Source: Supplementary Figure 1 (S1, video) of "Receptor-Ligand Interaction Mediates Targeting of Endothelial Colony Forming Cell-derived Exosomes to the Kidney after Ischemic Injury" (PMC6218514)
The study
The authors collect exosomes (vesicles defined as about 40–100 nm across) from medium conditioned by human cord blood endothelial colony forming cells, using successive centrifugations. They infuse them into mice after bilateral kidney ischemia and add them to cultured human umbilical vein endothelial cells, to study where exosomes go and what governs their uptake.

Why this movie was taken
It is part of the basic characterization of the exosome fraction, before any use in mice or cells. It is a single-panel, greyscale recording from a ZetaView nanoparticle tracking instrument. The sample is a suspension of isolated vesicles; no cells or tissue are filmed. In this method, bright spots on a dark field are normally light from individual suspended particles. The paper does not say whether this sample was dye-labelled. The file has 660 frames. No frame interval, clock or scale bar is given.

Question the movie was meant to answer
What do the particles in the exosome fraction look like in suspension, and how, if at all, do they move?

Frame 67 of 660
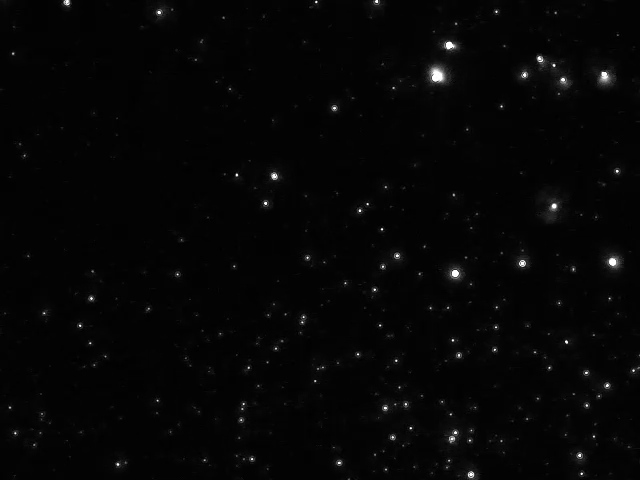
Vesicles shed by endothelial colony forming cells are suspended here, away from the cells that made them. Exosomes generally form when the membrane of a late endosome buds inward, and they are released when that compartment fuses with the plasma membrane. Each is a lipid bilayer enclosing proteins and RNA, able to carry cargo to a recipient cell such as an injured kidney endothelial cell. An exosome has no motor, so in fluid it should move only by Brownian collisions and any bulk flow, and so far these particles do. Until frame 59 a sheared flow carried a first set along, barely at one edge of the field and by about 5% of the field's width at the other, while each particle jittered about that path as diffusion predicts. Then every particle was replaced in one step with no shared shift, so the instrument probably moved to a second part of the suspension.

Here the particles are mostly dispersed as separate points, with a few close pairs that may be aggregates or just vesicles overlapping in projection. The population is clearly mixed: many faint particles accompany a few very bright ones. If the light is scattered, it rises with about the sixth power of size [PMC11080698], so the brightest are probably larger vesicles or clumps, and the smallest exosomes may go undetected. Spot width and rings reflect optics and focus, not vesicle diameter. Nothing here separates exosomes from co-pelleted protein aggregates or lipoproteins.

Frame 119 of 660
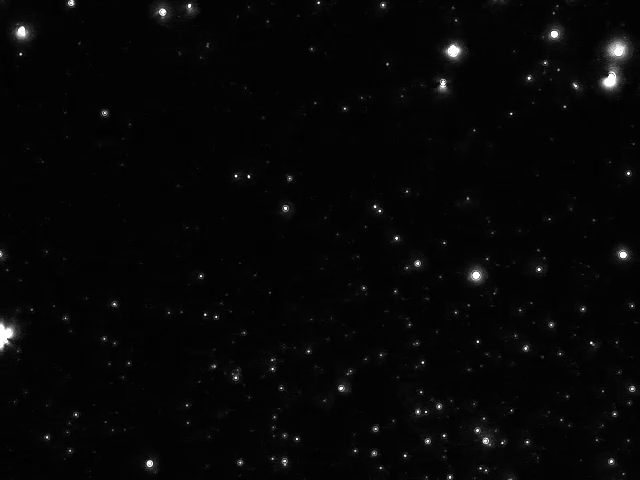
Fluid flow now dominates over Brownian motion: the suspending liquid carries most particles in one common direction, bright and faint alike. The drift is sheared. Particles along one edge of the field move only slightly, while those along the opposite edge travel roughly seven times farther, about 5% of the field's width. Electrophoresis in a uniform field would not by itself give this gradient, so convection, residual injection flow or electroosmosis near a wall is more likely.

Brownian motion is nonetheless present. Once the shared drift is subtracted, the particles' squared displacement grows nearly in proportion to elapsed time, along and across the flow, as diffusion requires. Fainter particles spread up to about twice as fast as bright ones, so brightness does report size on average. One close pair also changes its orientation, as independent vesicles or a tumbling dimer would. Late on, a bright particle in the slow region moves against the prevailing drift, perhaps in another fluid layer.

A hazy particle vanishes within the field and others appear, probably through depth. Several bright, irregular objects flare and dim, as tumbling clumps might. For any single particle, brightness is therefore a poor guide to size, because depth and orientation probably contribute too.

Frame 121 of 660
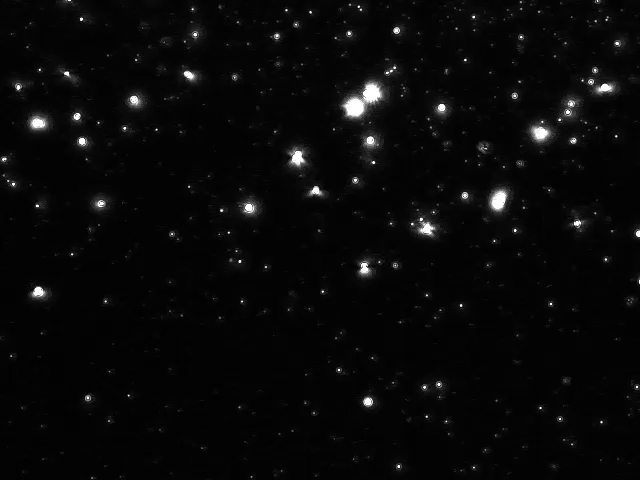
The vesicles themselves probably did nothing dramatic here; the instrument most likely moved to another part of the same suspension. Nearly every particle is replaced within a single frame step, with no common shift that matches old positions to new, and the new set is then almost stationary. Diffusion is far too slow for this, and a flow surge would probably leave streaks or continuing drift, although repeated frames weaken that test. Nanoparticle tracking instruments of this type normally sample several positions in the chamber.

The new population therefore tells us about variety, not change over time. It holds more very bright, irregular bodies, one with small satellites and another beside a second bright body, plus three small particles in a row. Clumped vesicles or co-pelleted debris could explain these, as could overlap in depth, so the fraction probably includes material larger than single exosomes. Tracks must restart here, and the earlier sheared drift cannot be assumed to apply at this position.

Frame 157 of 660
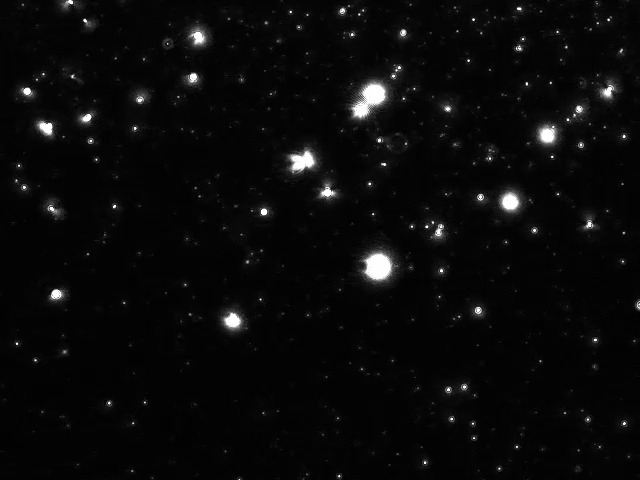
The suspending fluid is again carrying the vesicles in one direction, and the flow is sheared at this position too. Particles at the slow edge shift only slightly, while those at the opposite edge travel roughly ten times farther, about 4% of the field's width. My last note saw this set as nearly stationary, but that applied only to the short step after the jump; a flow gradient across the chamber now looks more likely than a local disturbance.

The large bodies flare and fade out of step with one another. Both members of the bright pair dim greatly and then recover while staying close together, and another body below them swells, fades and swells again. Unequal timing argues against a change in illumination, and recovery without loss of position favours tumbling clumps, though movement through depth could contribute. Elsewhere one bright body appears and another is lost, probably through depth.

Fainter particles keep steadier brightness, and the three in a row stay grouped, which shared flow or attachment could explain.

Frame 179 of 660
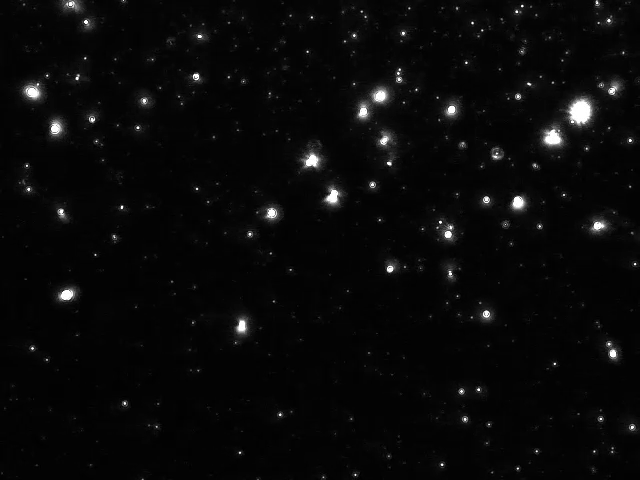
The suspending fluid keeps carrying the vesicles in the same direction with the same shear: particles at the slow edge barely move, while most near the opposite edge shift by about 2.5% of the field's width. The rate has held constant since this position was reached. A steady gradient strengthens the case for chamber flow. The vesicles show no self-directed movement.

The large bodies keep changing independently. One of the bright pair brightens and dims repeatedly, and a neighbouring body shrinks to an elongated spot and recovers. These cycles fit tumbling irregular clumps, whose scatter changes with orientation. The brightest body behaves differently: it fades quickly to a compact spot and stays dim while drifting with its neighbours, so either slow rotation or movement in depth could explain it.

A modest particle beside small neighbours flares strongly with almost no displacement, a further warning that brightness does not give the size of any one particle. A small cluster also flares, then reappears with nearly unchanged spacing. Its members are probably attached, though shared flow and slow diffusion remain possible.

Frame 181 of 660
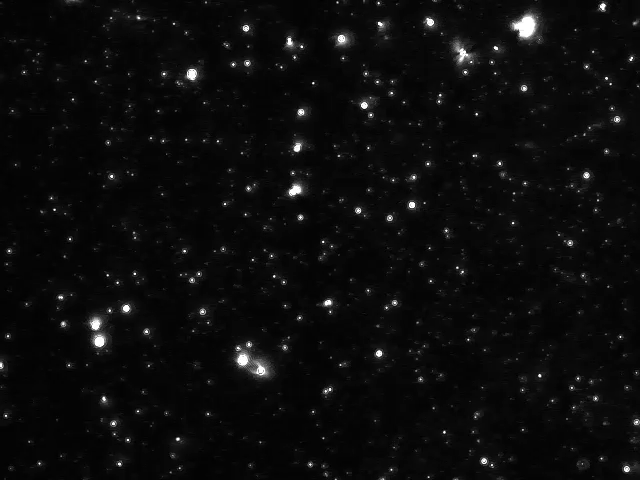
The suspension is probably being sampled at another place again, so the vesicles themselves have not changed. Every particle is replaced in one step, with no shared shift that matches old to new, and the new set barely moves in the next step. The last complete replacement came about 60 frames earlier, and this regular spacing favours programmed sampling over a flow surge.

This region holds many more faint, separate particles and fewer large bodies, closer to what a fraction of mostly dispersed small vesicles should look like. The fraction is therefore unevenly distributed, or less glare here lets dimmer vesicles show, so no single position gives the true proportions. Clumped material persists: one body has two bright centres in a shared haze, and another is irregular and branched. A line of faint specks could be vesicles held on a strand of co-isolated material, or chance alignment; moving together would support attachment. Drift and diffusion must be judged afresh here.

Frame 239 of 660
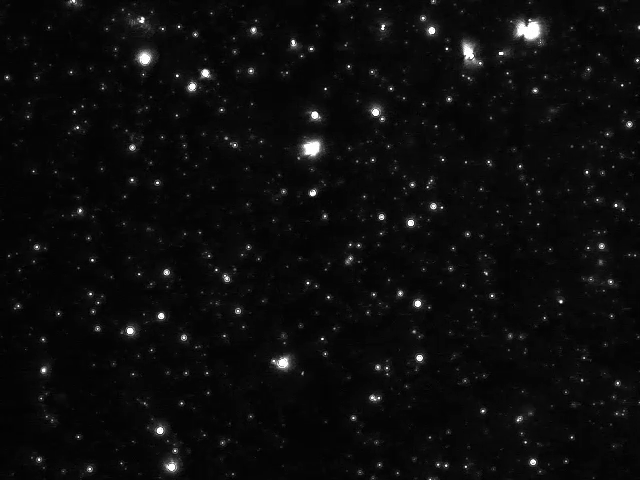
The suspending fluid is again carrying the vesicles along a sheared flow. Bodies at the slow edge shift by under 1% of the field's width and those at the opposite edge by about 8%, with a smooth gradient between. Near-stillness just after the jump was therefore only the short step, and finding shear at a fourth position further supports flow across the chamber.

One bright body breaks the pattern. It travels about 7% of the field's width against the drift within some 30 frames, while also crossing toward the fast edge, flaring, almost fading out and returning on the same path. It probably rides a fluid layer at another depth with a different direction; an exosome has no motor.

Two neighbouring modest particles close to near overlap. The in-plane gradient across such a small gap is too weak to do this, so diffusion or different flow depths probably brought them together, and overlap does not prove adhesion.

The two-centred body loses its haze and its second centre dims, yet a faint spot recurs near the same offset, leaving attachment possible. Its main centre swells hugely and then shrinks within about ten frames, while other bodies flare at other times; tumbling or depth changes fit. The line of specks holds for roughly ten frames and then scatters, as unattached neighbours would, so the strand idea gains no support.

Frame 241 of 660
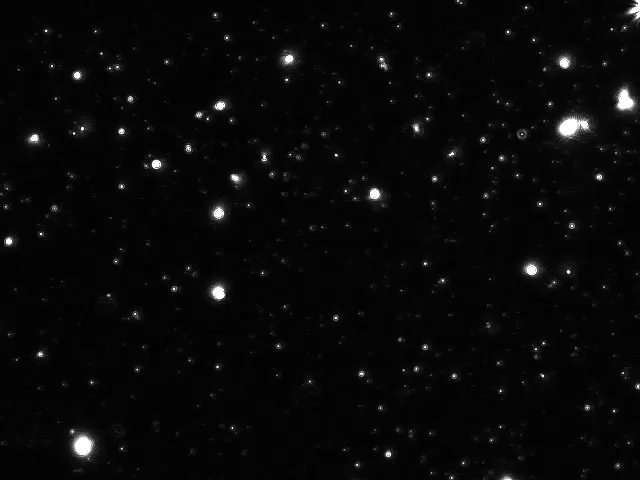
The suspension is being sampled at yet another place, so the vesicles have not transformed. All are replaced in one step with no common shift, and the new set stays in place during the next step, which may be a repeated frame. This fourth replacement again follows about 60 frames after the last, making programmed sampling much more likely than a flow surge.

Large bodies are more prominent here and fewer faint particles are visible, so the fraction again looks uneven, although glare may hide small vesicles. One lobed body and a large body touching a smaller one are probably aggregates or co-isolated debris, but overlap in depth remains possible.

Fine fringes between that touching pair, if not a camera or compression effect, suggest interference of scattered laser light, favouring scatter over dye fluorescence. Scatter would over-represent large material and would not identify it as exosomes. A ring-shaped particle is probably out of focus, supporting depth's effect on appearance.

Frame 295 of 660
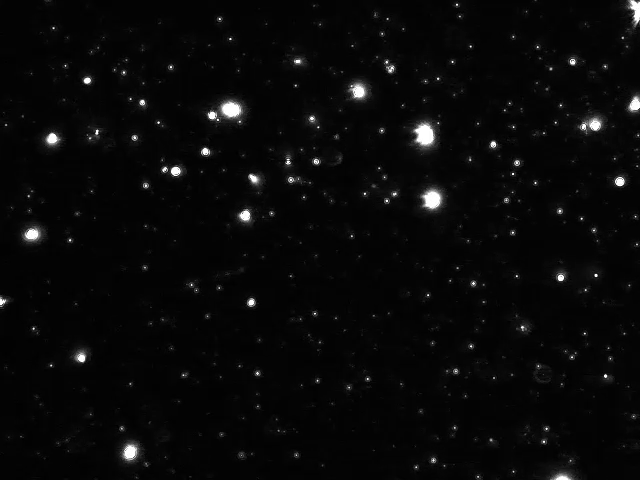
The suspending fluid again carries most vesicles along a sheared flow, now at a fifth sampled position: bodies near the slow edge shift by under 1% of the field's width, those near the opposite edge by about 8%. That makes chamber-wide flow more convincing.

One large body departs from this pattern. It emerges just after the previous frame, flares enormously, overtakes the earlier bright body and covers about 13% of the field's width, roughly four times its neighbours' drift, while crossing toward the fast edge; then it slows and nearly stops. A motor is not needed to explain this: it probably crossed fluid layers of different speed while changing depth, although depth is not measured. Another bright body hardly advances but crosses the other way, toward the slow edge, and one that emerges near that edge holds still. Deviations in opposite directions also suggest layered flow.

In the touching pair, the larger-looking member dims while its companion brightens, yet they stay adjacent. Tumbling or depth changes could cause this, and attachment is plausible but unproven. Their apparent size ranking was therefore unreliable. The small vesicles' Brownian motion does show once drift is subtracted: their residual squared displacement grows nearly in proportion to time, and faint particles spread almost twice as fast as bright ones.

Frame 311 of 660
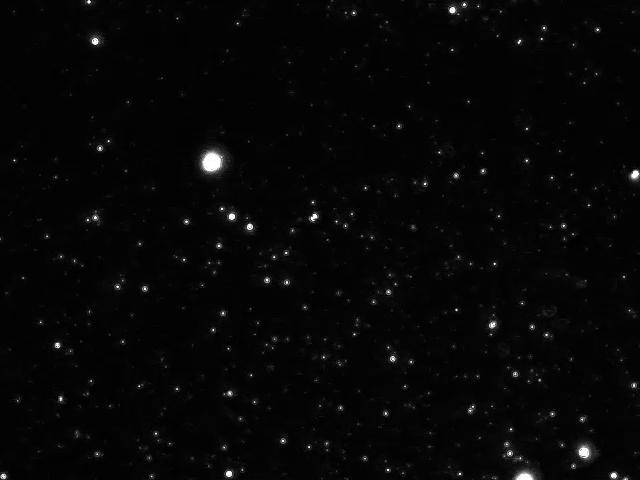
The instrument has probably moved to a sixth part of the suspension. The vesicle population is replaced in one abrupt change, again about 60 frames after the last, and the vesicles then drift only slightly. Shear is already visible: those at the slow edge hardly move, while those at the opposite edge shift by about 1.5% of the field's width in the same direction as before.

This region holds mostly faint, separate particles, consistent with dispersed small vesicles. One modest particle near the slow edge becomes elongated, then swells into the brightest round body within about ten frames, almost without moving. Growth or fusion is unlikely to be this fast; a tumbling clump or entry into the focal layer fits better. Faint neighbours remain visible, so glare probably hides vesicles only locally, which weakens my earlier suggestion.

A central particle brightens and then shows two lobes. This could be a rotating dimer, or a second vesicle arriving at another depth.

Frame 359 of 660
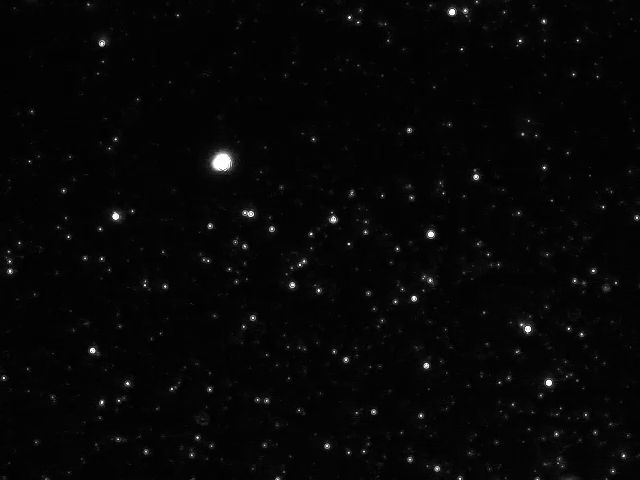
The fluid keeps carrying the vesicles along a sheared flow at the sixth position: particles at the slow edge hardly shift, those mid-field by about 3.5% of the field's width, and those near the opposite edge by about 7%. Against this drift, a close pair below the brightest body narrows to about half its spacing. Shear should separate them, because the leading member lies on the faster side, so Brownian motion or different depths probably brought them together.

The brightest body shrinks, swells, shrinks and swells again while shifting about 2% of the field's width. Repeated cycles favour a tumbling clump over simple entry into the focal layer.

Another large body appears abruptly, moves about 6% of the field's width across the flow, toward the fast edge, while also outrunning its neighbours, and then disappears. Settling of a dense aggregate would not by itself carry it faster along the flow, so another fluid layer or local convection is likelier. The central particle loses its second lobe, leaving rotation and overlap both possible. Most faint particles simply drift, with diffusion superimposed.

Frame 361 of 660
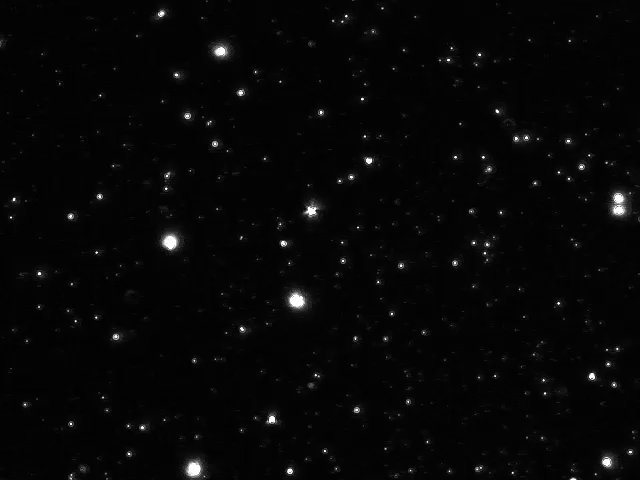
The instrument has probably moved to a seventh part of the suspension, so the vesicles themselves have not changed. The whole population is replaced in one step, with no shift that matches old particles to new, and the new set then holds its place. The interval is again about 60 frames, as programmed sampling would give.

This region holds several very bright bodies among many faint, separate particles. Two nearly equal bodies touch, and another has a jagged, star-like outline. Aggregated vesicles or co-isolated debris probably account for some of these, but overlap in depth or light interfering within one clump could look the same.

My earlier claim that the fraction is unevenly distributed was too strong: with only a few large bodies per view, their number would vary by chance even in a well-mixed suspension. Pooling positions is therefore needed to estimate its composition. Drift and Brownian motion cannot yet be judged here.

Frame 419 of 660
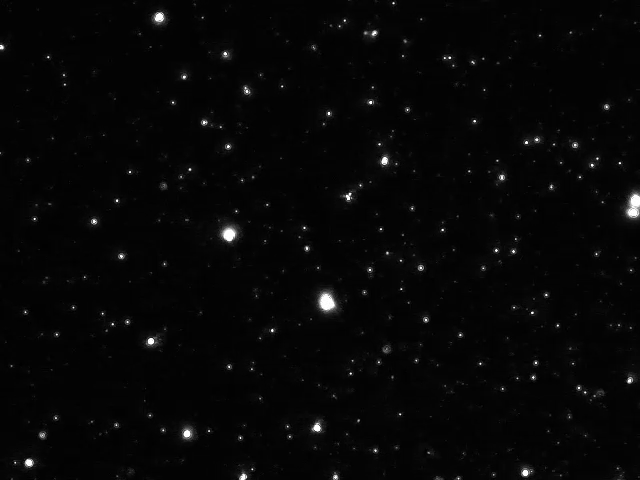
Sheared flow also carries the vesicles at this seventh position: particles near the slow edge hardly shift, some slightly backward, and those near the opposite edge by about 7% of the field's width. Two large bodies do not fit this gradient. One travels about two and a half times, and the star-shaped one about twice, as far as the flow at its place would carry it, and both also edge toward the slow side. They probably lie in faster fluid layers at another depth; their steady passive drift requires no motor.

The star-shaped body dwindles into a small group of distinct specks that travel together. This favours a clump of several particles over an optical outline alone, although breakup is not shown. The touching pair keeps its spacing while one member flares repeatedly, so attachment is plausible.

Other large bodies dim and recover on separate schedules, and one bright body appears only briefly. Tumbling or depth changes fit. The small vesicles' Brownian motion is not hidden by the drift: with drift subtracted, their residual squared displacement grows nearly in proportion to time, and faint particles spread about twice as fast as bright ones.

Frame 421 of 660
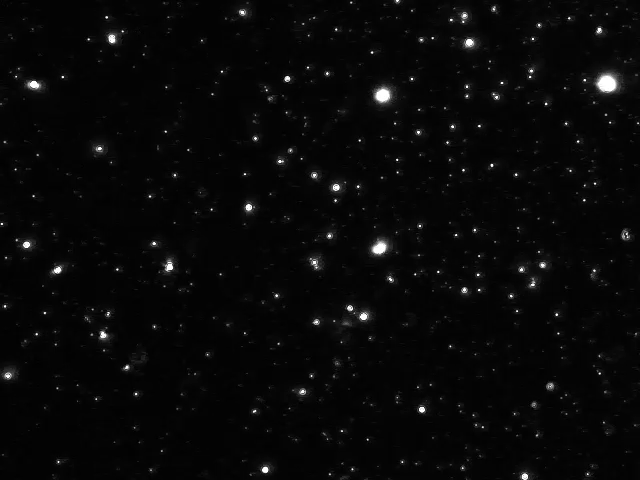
The instrument has probably moved to the next part of the suspension, so the vesicles themselves have not changed. The whole population is replaced in one step, and the new set then barely moves. Replacements every 60 frames would divide 660 frames into 11 positions, a number used in other ZetaView measurements of vesicles [PMC11080698]. If so, this is the eighth position.

Faint, separate particles are numerous here, as expected of mostly dispersed vesicles, and are denser on one side. Uneven illumination or chance could explain that as easily as concentration. Several large bodies persist, including an irregular one with small satellites in a speckled haze. This could be a loose aggregate or co-isolated debris, though overlap or defocused scatter could look similar.

Faint dashes do not establish flow: compression after the scene change could produce them, and the brighter particles are not streaked. Drift and Brownian motion cannot yet be judged.

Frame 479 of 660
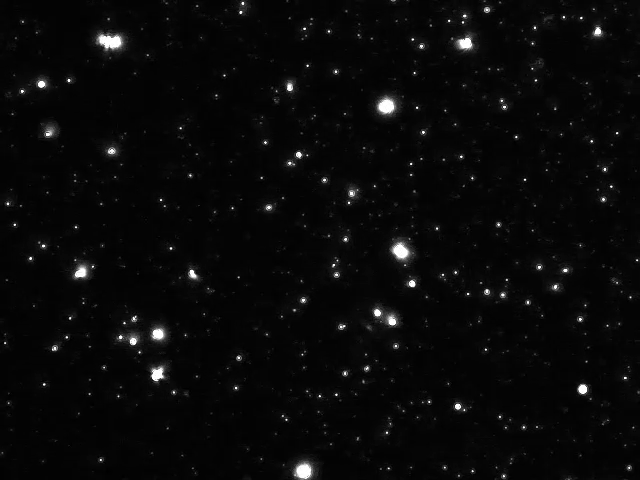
Sheared flow also carries the vesicles at this position: bodies near the slow edge stay put or slip back slightly, those mid-field shift by about 3% of the field's width, and those near the opposite edge by about 6%. One very bright body near the slow edge breaks this pattern, moving about 5% of the width and leaving the field within about 20 frames. A faster fluid layer at another depth is the likely carrier.

Tumbling gains its most direct support so far. One body lengthens into a rod whose long axis turns from oblique to nearly upright, then bends and looks compact again, as a rotating elongated clump would. A close pair brightens unequally but keeps almost the same offset as it drifts, favouring attachment.

A group of specks is less secure. One member flares hugely and dims, then a bright body leaves the rest, outrunning its neighbours several-fold and passing close to another body. Some of that grouping was probably overlap with a body in a faster layer.

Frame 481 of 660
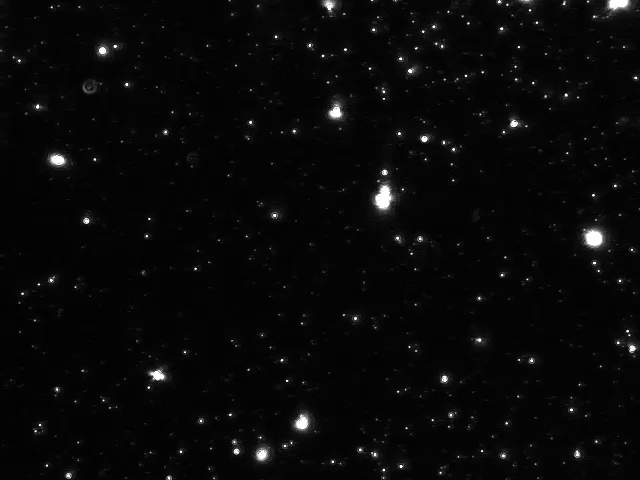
The instrument has probably moved to the ninth part of the suspension, so the vesicles themselves have not changed. Every particle is replaced in one step, with no shared shift that matches old to new, and the new set then holds its place. The change comes when a 60-frame schedule predicts it, which strengthens the 11-position reading.

The mixture resembles earlier positions: many faint, separate particles and a handful of very bright bodies. One is elongated and lobed, with a smaller particle just beyond its narrow end. A clump with a loose satellite would look like this, as would overlap in depth; shared drift and tumbling would favour attachment.

Two dim rings should not be read as vesicle membranes around a lumen. Exosomes of 40–100 nm are too small for light to resolve their walls, so these are probably particles out of focus, meaning the view includes particles at several depths. Flow and Brownian motion must be judged afresh.

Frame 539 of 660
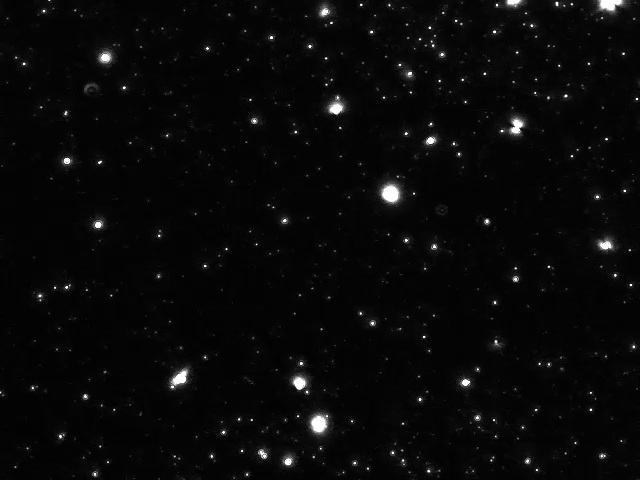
The suspending fluid is still sheared, but it carries the vesicles more slowly at this position. Those near the slow edge slip backward by under 1% of the field's width, and those near the opposite edge advance by about 4%. Across the positions so far, the drift at that edge first rose from about 5% to about 8% and then fell, while staying constant within each position. A flow simply dying away should not rise first or hold steady between jumps, so flow that differs between chamber positions is likelier.

Tumbling is less secure than I made it. One irregular clump turns from lobed to upright to star-shaped to oblique, yet its small satellite stays on the same side while both drift together. A rigidly attached satellite should swing around with a turning clump, so loose association or interference within the scattered light is possible. The lobed central body becomes round, and its satellite fades, flickers back once and is no longer visible at the end.

Other large bodies flare and fade independently. One vanishes mid-field and another appears nearer the fast edge; travel through depth probably explains both. No vesicle shows self-directed motion.

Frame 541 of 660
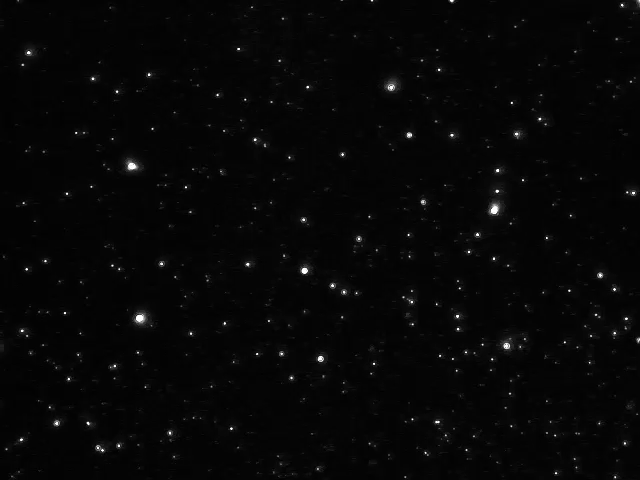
The instrument has probably moved to the tenth part of the suspension, on the 60-frame schedule, so the vesicles themselves have not changed. The whole population is replaced in one step, with no shared shift linking old particles to new, and the new set then holds its place.

Mostly dispersed small vesicles would look much like this view: faint, separate particles predominate, and the several huge, irregular bodies of the last position have no equal here. Large material is therefore probably a small minority by number, scarce enough to vary by chance between views. It could still matter to an exosome dose measured by protein, because one clump can hold the contents of many small vesicles.

A few modest particles lie in short rows, and one bright body looks slightly lobed; attachment and chance alignment are both possible. If flow varies smoothly from place to place in the chamber, this set should drift steadily at a rate of its own.

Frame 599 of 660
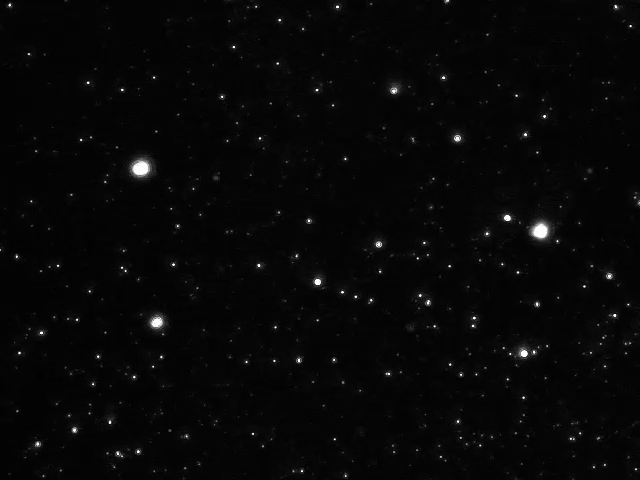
The fluid still carries the vesicles in sheared flow, but again slowly and at a constant rate: those near the slow edge slip slightly backward, and those near the opposite edge advance by about 3.5% of the field's width. This continues the fall that followed the earlier rise, in steps between positions rather than within them. Flow differing from place to place fits better than a flow dying away, though position and time remain confounded.

One large body enters late and crosses the flow, covering about 8% of the field's width in roughly 20 frames while its neighbours barely move. Settling alone is doubtful: other stray bodies have crossed the opposite way, and faint and bright particles share the same slight cross-drift. Local convection or another fluid layer is likelier; an exosome has no motor.

My last note was wrong that huge bodies have no equal here: several swell to that size, so one frame undercounts large material. Four bright bodies dim at about the same time, then recover unevenly, while a central particle and the faint ones keep their brightness, arguing against a lamp change. Tumbling or depth changes fit. The three-particle row stays grouped but spreads slightly, as unattached neighbours would.

